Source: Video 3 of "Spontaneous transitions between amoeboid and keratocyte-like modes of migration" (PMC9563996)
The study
The authors film single motile D. discoideum cells on glass and measure cell outline, projected area and F-actin distribution over time, then compare them with a mathematical model. Two ways of moving are known in this species: amoeboid (irregular, pseudopod-based) and fan-shaped (keratocyte-like, persistent, elongated perpendicular to the direction of motion). The strain is non-axenic DdB with a knockout of axeB, which encodes the RasGAP NF1; Ras activity is raised.

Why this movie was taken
It is one of the single-cell recordings used to describe migration behaviour in detail. Cells were starved in buffer for some hours to start development, then imaged in a glass-bottom dish on a laser scanning microscope (488 nm, 40x or 63x oil objective). Green is Lifeact-GFP, a marker of filamentous actin. Single panel; one frame every 4 s, 1752 s in total. The printed clock runs from 00:00 to 29:12, read as min:s although labelled "s". Scale bar 10 µm.

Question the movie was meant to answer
How do the cell's shape, movement and F-actin distribution behave over time?

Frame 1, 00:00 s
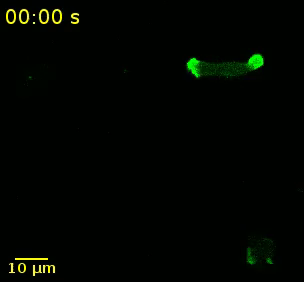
A Dictyostelium cell crawls by polymerising branched actin, largely through Arp2/3, beneath the membrane where Ras and PI3K signalling is locally switched on, while myosin II contracts the sides and rear. Patches of this excitable network normally appear, spread and die out, and their size and lifetime help determine whether the cell extends small pseudopods or advances as a broad fan. NF1 normally helps turn Ras off. Without it, Ras patches in related NF1-deficient strains are known to grow larger and last longer, so this cell should be prone to extensive actin fronts; the recording tests how those fronts shape its movement.

At the start, the main cell has two competing actin-rich regions rather than one front. It is stretched to about 23 µm but is only 4–5 µm wide, with Lifeact-GFP concentrated at both ends: one an irregular, spreading edge, the other a rounded lobe. The body between them carries only weak signal, so F-actin is sparse there. Probably the two ends are pulling against each other and stretching the cell, though a single frame cannot show direction, and a fan seen side-on to its travel could also be elongated. A second, dimmer cell nearby also carries two separate actin patches.

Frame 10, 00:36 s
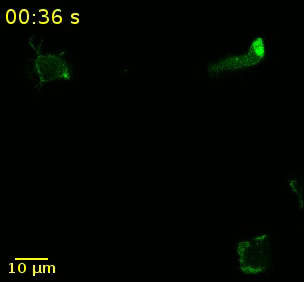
The main cell resolves its two-front competition: one front collapses and becomes the tail, while the other takes over. F-actin at the losing end is already fading by 12 s, when that end has not moved, and has roughly halved by 16 s. The end then draws in while the rest of its F-actin disappears, by about 4 µm at 24 s and 7 µm at 36 s, though its blurred edge may partly be lifting off the glass. Protrusion therefore begins to fail only seconds before withdrawal, and the two overlap; probably tension, from myosin II or the membrane, retracts an end that is losing support. The surviving front stays actin-rich and turns to advance about 5 µm sideways to the body. This favours opposing fronts over a side-on fan. Competition for shared actin-network components or membrane tension could explain the single winner, but neither is measured here.

In the dimmer cell, the separate actin patches extend into a nearly continuous band along two sides, with another patch opposite. A third cell comes into the focal plane bearing thin filopodia, probably as it settles and spreads on the glass.

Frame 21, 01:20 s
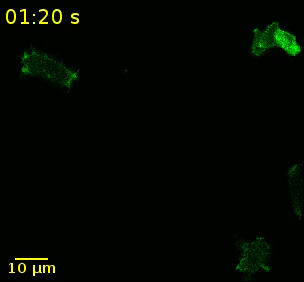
The main cell turns its winning front into net movement, but the front does not hold one direction. It first extends, then by 52 s splits into a broad lobe and a thin side projection. The broad lobe keeps dense F-actin and swings through more than 90°, while the projection dims and is absorbed into the body. The tail is drawn in by about 13 µm, keeping pace with the roughly 11 µm advance, probably through myosin II contraction and detachment from the glass. This is still amoeboid steering by front splitting, despite a large actin territory.

The filopodia-bearing cell supports the tug-of-war idea: F-actin patches build at opposite ends, both ends move outward, and the cell lengthens from about 10 to 18 µm as its filopodia largely disappear. By 80 s both patches have weakened without a clear winner.

The dimmer cell's actin band breaks into short-lived lobes on several sides, and it goes nowhere, consistent with protrusion lacking a dominant front.

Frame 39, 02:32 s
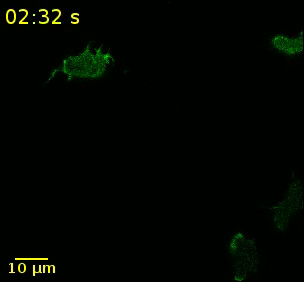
The filopodia-bearing cell breaks its tug-of-war by letting go of the glass at one end. Both ends taper into F-actin-rich points until 1:44, at about 20 µm tip to tip. By 2:08 the body is only about 9 µm across, mostly because one end has withdrawn, probably as contraction or membrane tension overcame adhesion. That end was still actin-rich at 1:56, so unlike the main cell's first collapse, F-actin loss did not clearly come first. The cell then respreads away from the lost end, its opposite edge advancing about 9 µm in 24 s with filopodia; the thin trailing strand may be a retraction fibre.

The main cell loses its dense front by 1:44, leaving diffuse cortical F-actin. It bends and partly leaves the field, so large fronts here are not necessarily stable.

The dimmer cell goes from four actin-rich lobes to two on one side, while the opposite side smooths and draws in. This is a first hint of polarity, but it has shifted only about 3 µm.

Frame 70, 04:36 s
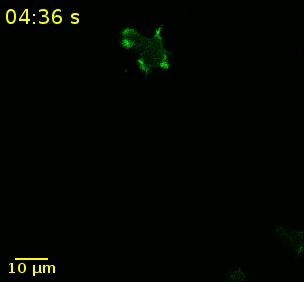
The filopodia-bearing cell, now the clearest one to follow, first gains net movement and then loses it as its single front gives way to several. Its body shifts about 17 µm by 3:56, roughly 12 µm/min. Early on the rear is drawn in faster than the front advances, the trailing strand vanishes and the cell shortens from about 14 µm to a rounded 8–9 µm. By 3:36 most filopodia are gone and one dense F-actin patch marks the leading side.

By 3:56 a second patch builds at another end. The cell elongates, then barely translocates; by 4:36 it has at least four actin-rich lobes, two of them forking from one arm. Probably excitable patches keep igniting without one suppressing the rest, still amoeboid rather than fan-shaped.

The dimmer cell strengthens its hint of polarity: one lobe fades by 2:52, and the rear follows the surviving front about 11 µm, mostly out of view. The main cell has left the field.

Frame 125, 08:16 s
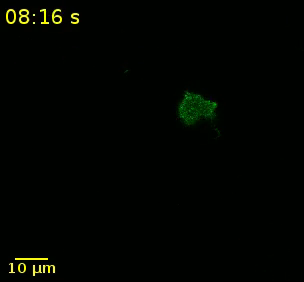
The filopodia-bearing cell resets its actin fronts, then travels behind two successive single fronts before losing polarity. By 5:12 its four lobes have resolved into two opposed fronts, a second tug-of-war that barely moves it. By 5:48 both patches are gone and the body has rounded up, bristling with filopodia, so neither end won. A single dense F-actin front at 6:24 then accompanies about 7 µm of travel in 36 s, with an elongated body and F-actin-poor rear. This supports the idea that a sole front, rather than total F-actin, permits translocation.

The in-focus body next shrinks to about half its area, probably partly lifting off the glass, and at 6:56 a separate F-actin spot appears ahead of it while the old patch stays behind. The spot is probably a new pseudopod touching down: by 7:04 it is joined to the body, the old patch fades mid-body, and by 7:28 a dense cap leads the elongated cell. Polarity is thus renewed by replacing the front, at about 8 µm/min.

By 7:44 the cap has thinned to an edge drawn out to two points, briefly like a fan's. By 8:16 the footprint has roughly doubled, with diffuse F-actin and no dominant front. Probably the cell has flattened onto the glass, though a focus shift could contribute.

A cell at the field edge shows two actin-rimmed lobes at 7:04, either a split front or macropinocytic cups.

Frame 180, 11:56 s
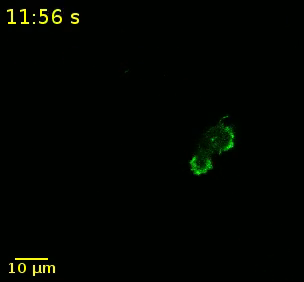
The filopodia-bearing cell cycles through another round of ignition and collapse of actin fronts, so it changes shape far more than it travels: about 12 µm net in 220 s. Most of that comes early, and behind a dense front. The flattened cell, with filopodia on several sides, forms a compact F-actin patch at one tip by 8:36 and pushes out a lobe there. The opposite side draws in, the footprint roughly halves by 8:52, and the body shifts about 7–8 µm toward the patch. The patch dims briefly at 8:52 but is dense again by 8:56 and still leads at 9:08. This agrees with the earlier runs led by a single front.

By 9:12 a second patch appears at the far end, and the opposed patches stretch the cell to about 17 µm by 9:28, ending the run. Further patches appear as the body arches at 10:08, and almost all are lost by 10:44. A single new patch lights up by 11:20 and the cell turns back, trailing thin fibres. By 11:56 it is a dumbbell about 19 µm long, with two actin-rimmed lobes joined by an F-actin-poor waist.

Probably this is another unresolved tug-of-war. The smaller lobe's dim-centred ring could instead be a macropinocytic cup, and early cytokinesis also gives ruffling poles; separation would decide.

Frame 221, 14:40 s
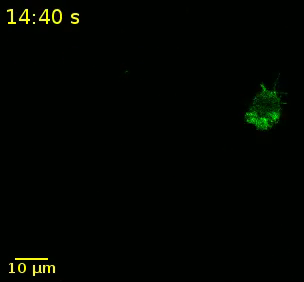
The filopodia-bearing cell resolves its dumbbell by retracting the smaller lobe, not by dividing. By 12:24 that lobe has dimmed while the other front has become a curved arm, and by 12:52 both are drawn into one compact body, which argues against cytokinesis. A transient macropinocytic cup remains possible.

The cell then makes its longest run in several minutes, started by a new actin-rich lobe. At 13:08 an F-actin-dense spot appears just ahead of the body and joins it within seconds, probably a pseudopod settling onto the glass. The lobe dims as the cell stretches to about 20 µm at 13:20. The rear is then drawn in, ending as a small actin-rich knob that pulls a thin thread, probably a retraction fibre. The visible body shifts about 17 µm from 12:52 to 14:12, roughly 13 µm/min. From 13:24 the leading half is blurred, probably lifted off the glass or out of focus, and apart from filopodia at its tip by 13:48 its F-actin cannot be judged; the later run may or may not have had a dense front.

By 14:40 the cell is back in focus, with a dense F-actin band about 11 µm wide facing back along its path and filopodia opposite. Polarity has probably reversed; whether the band drives a fan is still open.

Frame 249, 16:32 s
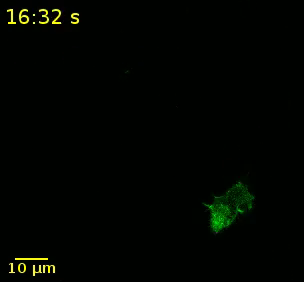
The cell confirms its reversed polarity by retracing its path, but its broad F-actin band does not drive a fan. By 15:00 the band has split into a ridged flank patch and a patch on a new projecting lobe; the flank patch fades by 15:16 and the lobe leads. The body stretches along its travel, opposite to a fan, and shifts about 18 µm by 15:36. Its leading end carries two small F-actin foci while the rear blurs, probably lifting off the glass.

This amoeboid run then stalls: at 15:56 the cell is compact and dim. At 16:00 an isolated F-actin-rich spot appears a few micrometres from the body; it enlarges and merges within 8 s, probably a new pseudopod settling onto the glass. It becomes the front, so by 16:12 the cell has re-elongated toward it. By 16:20 this front forks into two F-actin-rich arms; one broadens and leads, while the other dwindles to a flank stub. The losing arm leaves the curved F-actin rim and notch seen at 16:32, so a macropinocytic cup is less likely there.

The body moves about 13 µm in the 20 s to 16:32 as the rear is drawn in. At nearly 40 µm/min this is unusually fast for crawling, so weak adhesion may let contraction pull the cell forward onto its new front. The leading half is now F-actin-rich.

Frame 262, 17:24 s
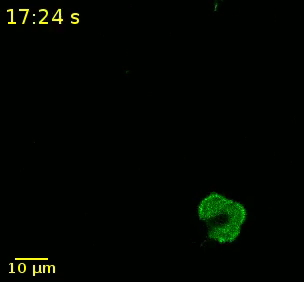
The cell abandons its two-ended amoeboid shape as one F-actin territory takes over most of its underside, then hollows out. Dense F-actin appears mid-body at 16:40; by 16:48 the former leading lobe has dimmed, and it withdraws by 17:08, leaving thin retraction fibres. Meanwhile the actin-rich disc widens from about 10 to 14 µm. The footprint grows from roughly 155 to 200 µm², larger than at any earlier moment, and the summed Lifeact-GFP signal about doubles between 16:32 and 17:00. Its centre begins to dim at 17:16, and by 17:24 a thick horseshoe surrounds an F-actin-poor hollow that opens toward the fibres.

This is probably a basal actin wave: excitable Ras/PI3K-driven polymerisation spreads outward until it reaches the cell border, leaving an interior that has switched off and is temporarily refractory. In other work axeB knockouts form abundant PIP3 patches on their underside, whereas their wild-type parent does not (PMC5154761), so loss of NF1 could favour such a territory. The hollow could also be membrane lifting off the glass.

The spread cell barely travels, probably because actin pushes on most sides. The gap breaks that symmetry, perhaps marking a future rear; in related cells such waves can produce fans, but none is established here yet.

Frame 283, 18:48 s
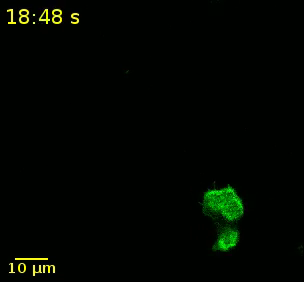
The cell breaks its single ring-shaped F-actin territory into two opposed fronts, so the suspected basal wave produces another tug-of-war rather than a fan. The horseshoe thins on the side away from its gap by 17:52, and by 18:08 an F-actin-poor waist crosses the whole cell. The gap I suggested might become the rear has thus become the middle. Probably the refractory interior reached the border on both sides, leaving two surviving wave segments.

The larger segment forms a crescent about 14 µm wide, briefly fan-like, but the smaller lobe holds the opposite end. Each end moves out only 2–3 µm, stretching the cell from about 15 to 20 µm with little net travel. An F-actin rim at the crescent's flank at 18:32 is gone by 18:48, when that lobe is compact and bears filopodia. The smaller lobe has narrowed to a tapered tip, perhaps starting to retract, yet is still F-actin-rich.

In oversized Dictyostelium cells, such waves can drive cytofission; here faint signal still bridges the lobes, so division is not shown.

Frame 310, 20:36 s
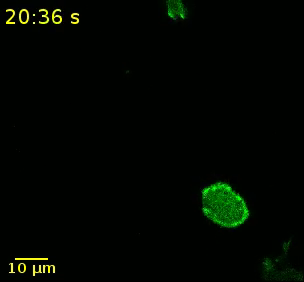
The cell ends its tug-of-war by keeping the larger front, and comes close to a fan in shape without moving like one. The smaller lobe narrows, loses its F-actin rim by 19:24 and is drawn in about 7 µm by 19:44, so cytofission did not occur. The winner is then a bean-shaped cell with a continuous F-actin band along its convex edge and little along its concave side, the layout expected of a fan.

That polarity fades: by 20:00 the concave side has filled out, probably with contents from the retracted lobe, and the F-actin rim nearly encircles an oval about 15 by 11 µm. The convex edge gains at most 1–2 µm. Probably the wave runs along the border, where outward pushing is balanced by membrane tension and has no clear rear. The rim's persistence for about 90 s fits prolonged Ras activity.

By 20:36 one short side is flattened and its rim is patchy, a possible new rear. Other cells are entering from the field edges.

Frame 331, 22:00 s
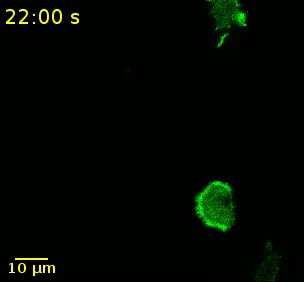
The cell finally breaks its closed ring and becomes polarised, taking on the layout of a fan. The F-actin rim closes all the way round by 20:48, and the cell stays put. By 21:20 the rim is thinning on one side; by 21:32 it is largely lost there and an F-actin-poor zone indents the interior. That side then flattens and draws in about 3 µm by 22:00, so F-actin loss precedes retraction, as at the main cell's first collapse. The short side I flagged as a possible rear has instead joined the front.

A continuous F-actin crescent now spans the 15 µm width, opposite a nearly straight rear. Probably the wave died locally, letting myosin II contract there. The dark zone could also be membrane lifting off or a contractile vacuole. The front gained only about 2 µm in 84 s, so persistent fan migration is not yet shown.

A neighbour at the field edge stays amoeboid, shifting its small F-actin patches between corners, so both F-actin patterns coexist in this dish.

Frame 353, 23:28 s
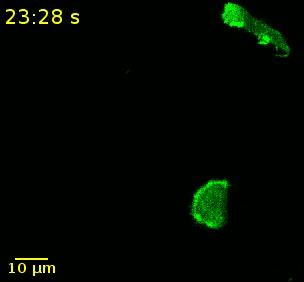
The cell holds its single broad front for the whole interval, so it now keeps a fan's layout and travels toward its F-actin edge, though very slowly. A continuous crescent about 15 µm wide persists opposite an F-actin-poor rear, and both edges move 1.5–2 µm the same way in 88 s, little more than 1 µm/min. The dark zone is gone by 22:16, leaving a concave rear that straightens by 23:28; this fits local withdrawal better than a persistent vacuole. Probably prolonged Ras activity sustains the crescent while myosin II restrains the rear, but strong adhesion or membrane tension may limit the advance. Persistent polarity alone does not give efficient fan migration.

The neighbour shows the amoeboid contrast. Its front forks into two F-actin-rich lobes by 23:00, then one narrow arm extends. Dense F-actin occupies the opposite end, and the cell reaches about 26 µm, probably another tug-of-war, unless that end is a second touching cell. The thin-rimmed hollow at its far tip may be a collapsing lobe or macropinocytic cup.

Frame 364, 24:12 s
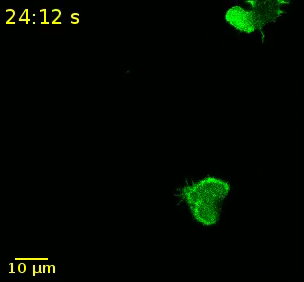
The slow fan-like cell roughens its single broad front, as one part of the F-actin crescent pushes ahead while the rest stalls. Filopodia appear along the crescent by 23:52, and by 24:12 a lobe bearing them projects about 3 µm beyond the old edge. The neighbouring front stays put or slips back slightly, leaving an F-actin line across the lobe's base, perhaps remnants of the earlier front. The F-actin-poor rear draws in about 2–3 µm and turns concave again, so front-to-rear polarity survives, and the large footprint does too. Probably a new excitable patch has ignited locally. It may be the start of a return to pseudopod steering, or only a passing protrusion on a fan: another cell of this strain, recorded as fan-shaped, grows a small front lobe and absorbs it within about 40 s.

The neighbour's long arm collapses within about 16 s, leaving a thin fibre. It becomes a compact, dense lobe beside a dimmer, spiky one that spreads out of the field. Their increasingly sharp boundary strengthens the possibility of two touching cells, which would weaken my tug-of-war reading.

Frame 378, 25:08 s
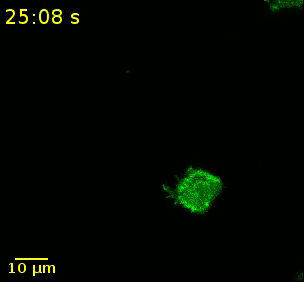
The cell does not return to pseudopod steering: the side lobe draws back within about 8 s, and later bulges on the front are absorbed or stay small. Broad polarity survives, and the cell travels roughly 4 µm in 56 s, mostly after 24:32 and faster than its earlier 1 µm/min. The F-actin-poor rear fills its concavity and follows, so the crescent gives way to a compact body about 14 µm across, with a patchy rim around more of it.

Twice the front bulges beyond an F-actin arc, which remains as an inner line. Probably new protrusion starts ahead of older cortex; a bleb is possible, although the 24:48 bulge already holds F-actin. The small actin patch ahead of the edge at 24:40 becomes a persistent branched tuft, probably filopodia partly above the focal plane.

The neighbour's dense lobe dims before withdrawing toward the spiky body, which favours one cell retracting a lobe, though two departing cells remain possible.

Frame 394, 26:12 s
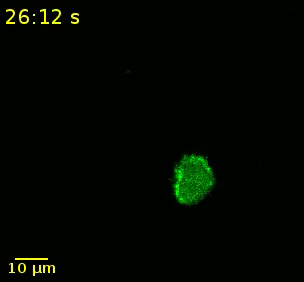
The cell turns toward a new side protrusion and absorbs it, so its course changes without its large body giving way to a pseudopod. The tuft I noted shrinks to a thread by 25:20 and is nearly gone by 25:28. Meanwhile, on an adjacent side, a thin, F-actin-rimmed lobe appears about 6–7 µm beyond the dense body. It first shows as a dim-centred loop, then gains weak internal F-actin. Appearing within 12 s and faintly linked to the body, it is probably a pseudopod settling onto the glass; a bleb or macropinocytic cup is possible.

From 25:40 its tip carries filopodia and slowly recedes as the body's actin-rich flanks move out around its base, absorbing it by 26:12. The body shifts 3–4 µm that way, mostly by 25:40, turning roughly 40° from its previous course, and the opposite edge follows about 2–3 µm. Probably the lobe biased where the wide F-actin rim advanced, but weak adhesion or little sustained polymerisation kept it from taking over. The cell is now elongated along its travel, about 15 by 12 µm, opposite to a fan, with its densest F-actin on one flank.

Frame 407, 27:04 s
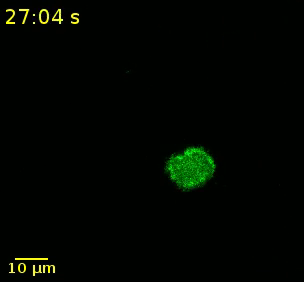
The cell keeps creeping the same way, but draws in its rear more than it extends its front, and no new protrusion takes over the lead. The dense F-actin flank breaks into knobs by 26:20 and pushes out a ragged lobe at the front corner by 26:28. By 26:40 that lobe has collapsed to a few filopodia as the flank dims. A smaller bulge beyond an F-actin arc at mid-front follows at 26:48, and is replaced by 26:56 by a notch with a bright F-actin focus and one filopodium. The notch leaves a shallow cleft between two front lobes.

Meanwhile the rear advances about 4 µm and the front about 2 µm, with thin fibres near the rear flank, probably retraction fibres. The cell is again slightly wider than long, about 15 by 13 µm, but its thin F-actin rim has little front-to-rear bias, so this is not a return to the fan. Probably excitable patches ignite but die before gaining territory, while contraction reshapes the body. The notch could also be a closing macropinocytic cup.

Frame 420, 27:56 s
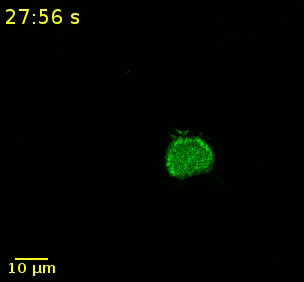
The cell extends a ragged, filopodia-bearing lobe at its front and then moves the body into part of that space, so front and rear now keep pace. The cleft fills by 27:20 without a visible F-actin-coated vesicle, weakening my suggestion of a closing cup. Dense F-actin gathers there, and by 27:28 a lobe reaches about 5 µm beyond an F-actin arc at its base. It widens sideways by 27:40 with a dim interior; by 27:48 a continuous F-actin edge has moved forward behind it.

The filopodial tips then stay nearly put as a sparse tuft while the body closes in. Probably the lobe itself partly withdrew or lay above the focal plane, and the flanks advanced around its base.

Front and rear each move about 3–4 µm, near 4 µm/min. The rear straightens, leaving a thin corner fibre, probably a retraction fibre. The D-shaped outline is fan-like again, and a lobe that grows and is overtaken by the body also occurs on another cell of this strain recorded as fan-shaped. Polarity is weaker than in the earlier crescent, however, because the patchy rim still extends around the flanks.

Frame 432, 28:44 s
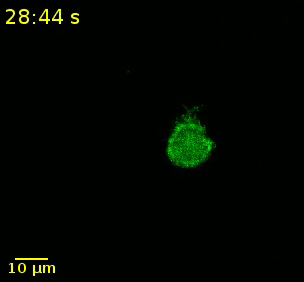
The cell keeps its direction by renewing protrusion at the same front site, now as a narrow lobe rather than a broad edge. By 28:04 the body has filled the gap behind the filopodial tuft. From 28:20 it tapers toward the tuft with F-actin concentrated on both shoulders, and by 28:28 the lobe has its own F-actin rim. This time the filopodia advance with the cell: their tips move about 7 µm, reaching roughly 5 µm ahead of the body, with a loose mesh at 28:36 that may be the partly visible edge of a thin pseudopod above the focal plane.

The front gains about 4 µm and the rear 3 µm, again near 4 µm/min. The trailing fibre is gone by 28:20 and the rear rounds up, probably through detachment and contraction. F-actin patches at the rear and one flank fade within seconds, but by 28:44 that flank bears a small bulge with a dim centre, a new pseudopod or macropinocytic cup. The D-shape has become a pear, then a near-round body. It is no longer fan-shaped in outline, but it keeps its large footprint and one nearly straight course, unlike the small, multi-fronted, turning cell before 16:30.

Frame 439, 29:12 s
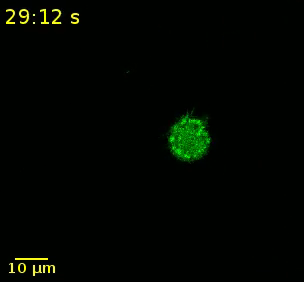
The cell loses its leading lobe and ends the recording nearly round, about 13–14 µm across, with no dominant front. The filopodial tuft narrows to a single strand by 28:52, then shortens to about 2–3 µm as the body closes in; the body's front gains only about 1 µm while the rear draws in about 2 µm. The flank bulge flattens by 28:52, leaving an F-actin patch but no visible internalised vesicle, so it was probably a failed pseudopod. Filopodia on the opposite flank at 29:04 also largely vanish by 29:12. F-actin is by then scattered in foci around the border, with a small dim-centred ring near the front, possibly a macropinocytic cup.

The cell has nevertheless not gone back to its first way of moving. Since about 17:00 its footprint has stayed near 200 µm², against about 110 µm² before 16:30, with several times the earlier summed Lifeact-GFP signal in the focal plane. In the last five minutes it crept about 19 µm along an almost constant course. Other cells of this strain that do revert shrink and lose most of that signal within tens of seconds; nothing like that is seen here. Probably one large wave territory persists while its border loses polarity. Raised Ras activity may permit such a territory, though one cell cannot establish cause.

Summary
Dictyostelium crawls by igniting patches of actin polymerisation, driven by Ras/PI3K in other work, while myosin II probably draws in unsupported edges. NF1 loss should enlarge and prolong these patches; Lifeact-GFP shows only their F-actin.

The first main cell resolved two opposed fronts by 0:36, steered by front splitting and left the field by 4:36. A second, filopodia-bearing cell then repeatedly gained and lost fronts until about 16:30. Single dense fronts accompanied most runs, often beginning as a separate actin-rich spot ahead of the body (6:56, 13:08, 16:00), while opposed fronts mostly stretched the cell.

At 16:40 F-actin took over much of this cell's underside, hollowed into a horseshoe by 17:24 and broke into two opposed fronts by 18:48, probably a basal wave. The larger front survived and its rim closed at 20:48. Local F-actin loss then created a rear, leaving a broad crescent from 22:00 to 23:28. From 24:12 small lobes came and went on this front. The cell crept at about 4 µm/min, keeping its large footprint, and ended round, without a dominant front, at 29:12.

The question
Shape, movement and F-actin change together in one switch, at 16:40–17:00. Before it, migration is amoeboid: irregular outlines, reversals and short-lived F-actin patches, a median footprint of about 110 µm², about 10 µm/min, and net displacement only 0.4 of path length. After it, F-actin lies in large territories or a border band, the footprint stays near 200 µm², and the summed Lifeact-GFP signal in the focal plane is about four times higher. Speed falls to about 3 µm/min but net displacement is 0.8 of path length, and 0.9 from 24:12.

The switch does not reverse by 29:12; other cells of this strain that revert lose area and signal within tens of seconds. The clearest fan is at 22:00–23:28, with a 15 µm F-actin crescent, an F-actin-poor rear and elongation across the path. Later the course is steady after one turn near 25:20, but the rim is patchy and the outline varies from D-shaped to round. Fan-shaped Dictyostelium elsewhere move at about 6–11 µm/min (PMC8666840), so this is a slow, weakly polarised example. Without an NF1-positive control, NF1's role cannot be judged.

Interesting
1. The footprint nearly doubled within about 30 s of the new F-actin territory appearing, then held for 12 min. The cell seems to have two states rather than a continuum, and other cells of this strain pass between them in both directions, which argues against photodamage alone. Spreading by the wave or stronger adhesion could hold the larger state; flattening into the focal plane could exaggerate the signal. The change is clear, its cause unknown. Interference reflection microscopy at different light doses would test this.

2. The cell moved fastest in its large state after its crescent frayed: 1 µm/min with a smooth front and F-actin-poor rear, about 4 µm/min once small lobes appeared. F-actin polarity alone therefore does not set speed here. Membrane tension or adhesion across a wide front may limit it, while local lobes relieve it. Confidence is moderate for the rates, low for cause. Traction and membrane-tension measurements would test it.

3. F-actin loss began before edge withdrawal twice, by several seconds at 0:12–0:36, where the two overlapped, and by 10–20 s at 21:12–22:00, but not clearly at 1:56–2:08. Local extinction of the actin network may let a rear form, while detachment offers another route. Confidence is moderate for the order, low for cause. Ras, PIP3 and myosin II reporters would establish timing; local optogenetic Ras inhibition would test causality.

